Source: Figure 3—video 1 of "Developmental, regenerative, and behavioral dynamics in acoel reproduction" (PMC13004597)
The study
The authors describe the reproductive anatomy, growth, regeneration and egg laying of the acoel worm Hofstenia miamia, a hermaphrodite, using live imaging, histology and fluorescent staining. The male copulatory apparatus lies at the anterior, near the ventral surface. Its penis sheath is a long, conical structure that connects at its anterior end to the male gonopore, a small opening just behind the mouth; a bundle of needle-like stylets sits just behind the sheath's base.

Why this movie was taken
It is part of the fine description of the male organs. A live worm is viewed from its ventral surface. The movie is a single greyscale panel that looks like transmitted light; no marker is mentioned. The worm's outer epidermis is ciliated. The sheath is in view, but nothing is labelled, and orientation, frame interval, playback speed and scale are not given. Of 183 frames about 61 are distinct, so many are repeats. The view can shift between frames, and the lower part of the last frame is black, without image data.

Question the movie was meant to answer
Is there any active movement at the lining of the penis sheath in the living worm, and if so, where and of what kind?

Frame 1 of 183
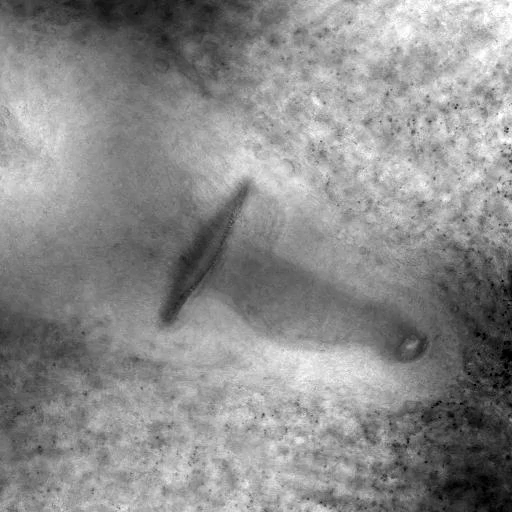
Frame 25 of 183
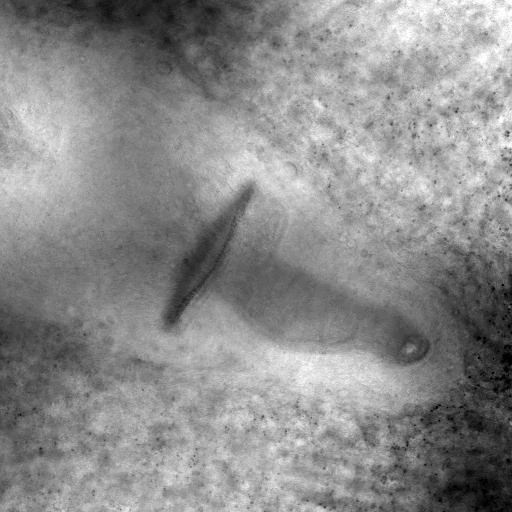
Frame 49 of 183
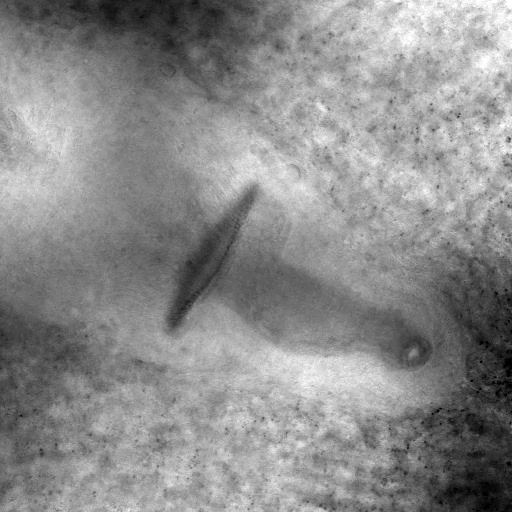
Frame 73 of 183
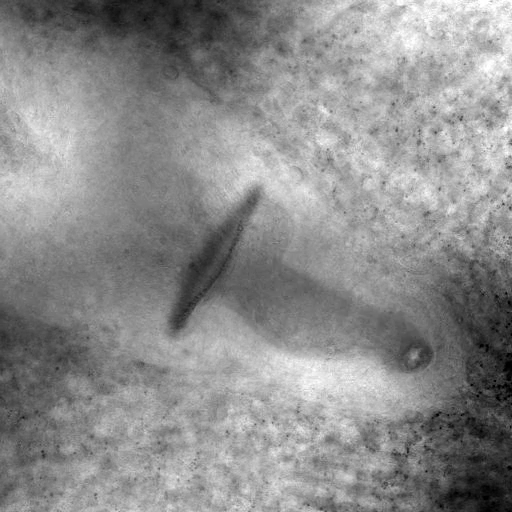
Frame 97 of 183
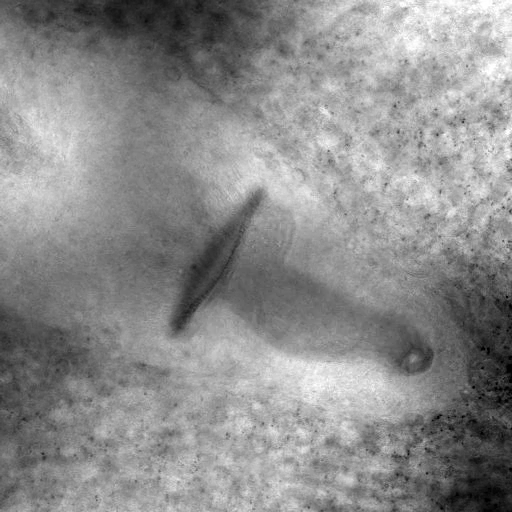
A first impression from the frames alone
The penis sheath has an actively moving, probably ciliated lining along its length while the organ stays relaxed. Seen: the border of the cone changes in fine detail between almost all distinct images, with bumps at 16-22, a thin wavy inner line at 25, ripples at 37 and 129-130, and fine swirled texture at 154-155. The taper, the spindle and the ring rim stay nearly constant. Clear tissue just outside changes much less although it lies under the same ciliated epidermis. Inference: cilia beating on the inner epithelium fit best. Muscle should bend or narrow the wall, and epidermal cilia should flicker on both sides of the outline. A ciliated sheath could move mucus, fluid or sperm, or keep the passage clear, but no transport is seen.

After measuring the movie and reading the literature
Beating cilia line the worm's penis sheath
In one filmed live acoel worm the whole inside of the resting penis sheath, from its opening to its flared base, flickers quickly while the tissue around it does not, which fits the beating cilia that the authors themselves report there.

The movie shows one worm's resting penis sheath: a tapered tube with a bright-centred ring at its narrow end, probably the male gonopore, and a dark spindle at the broad end, probably the flared base seen edge-on (anatomy inferred from Figs 3 and 4). The question was whether its lining moves.

Something in it does. In 59 of 59 successive pairs of distinct images the sheath changes more than the tissue on either side, and in 57 of 59 more than twice as much. The change is 1.5% of intensity in the sheath and 4.4% in the ring, against 0.40-0.45% outside, and it falls 3 to 5 fold across the wall. In tiles, 33 of 35 inside and 0 of 680 outside are both strongly and quickly changing. In the sheath the change is complete after one image and then level; outside it grows with the interval, as for drift. Simulated jitter gives a twentieth of the sheath signal.

Some results qualify this. The first reader placed the movement at the border, but it covers the full projected width. That fits cilia on near and far walls, yet does not by itself exclude moving contents. Part of the ring and lobe signal grows with the interval, and the sheath widens slowly by 1-2 px. The shapes named at single frames are samples of an ever-changing pattern.

Cilia on the inner epithelium are the best explanation, but are inferred: single cilia are not resolved and no stain or electron microscopy exists to test it. Epidermal cilia should not respect the outline, and slow widening is not fast flicker. Swimming sperm are not formally excluded, though histology places sperm behind the stylets. In video 2, where the gonopore's long cilia are visible, it flickers far above other tissue in 73 of 73 pairs; there, however, all tissue is level with the interval, so only the size of the flicker, not its timing, supports the comparison. Frequency, direction and transport could not be recovered, and the suggested functions are untested.

This is the stated point of the movie: its legend says that beating cilia line the sheath and are distinct from those of the epidermis, and the text notes agreement with other hofsteniids. What is added is a count, a map, and the detail that activity reaches the base. Whether the base's hair-like fringe beats stays open. The reader's finding is essentially right, but not new.

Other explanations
1) Swimming sperm or other moving contents in the lumen (about 4%): also fast and confined; no discrete moving bodies were noticed, and the histology shows sperm in the prostatic and seminal vesicles behind the stylets. Not excluded by any measurement here. 2) Epidermal cilia over the organ (about 1%): should flicker on both sides of the outline; flicker falls 3 to 5 fold across it. 3) Muscle contraction (about 1%): widths vary by 0.65-1.5 px with a slow 1-2 px widening, too slow to explain change that is complete after one image. 4) Drift, focus or compression (about 1%): simulated jitter gives 0.07% against 1.47% seen in the core; re-registering to the spindle leaves 1.47% unchanged. Drift does contribute to part of the ring and spindle signal.

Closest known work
PMC13004597 (opened): same movie, same place, same claim; it gives no measurement. Left as new: only the count, the map and the finding that flicker covers the projected width and reaches the base. PMC11639810 (opened): review of motile cilia in human reproductive tracts; same general idea of ciliated male ducts whose beating aids sperm transport and prevents clumping, but another organ and animal. PMC13403294 (not opened): rotifer male system ultrastructure, loosely related. The older hofsteniid descriptions cited by the paper did not turn up in the searches and were not read.

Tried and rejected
Beat frequency: no usable spectral peak and lag-1 correlations near zero, so the beat is undersampled. Wave or transport direction: no consistent moving peak along the axis. A motionless base fringe: suggested by a variance ratio of 0.56, dropped because fractional flicker of the spindle stays above tissue after its own registration and exceeds outside tissue in 58 of 59 pairs. Lag test in video 2: far tissue there is flat too (1.19 to 1.28 in a check up to lag 10; 1.41 to 1.34), so flatness with lag does not separate cilia from other tissue in that movie; only the size of the flicker does. Video 2 also has torn images and registration jumps, so it was redone pair by pair. Two control regions in a check returned no value because of a padded border; dark-tissue controls in a check gave 0.51-0.52%.

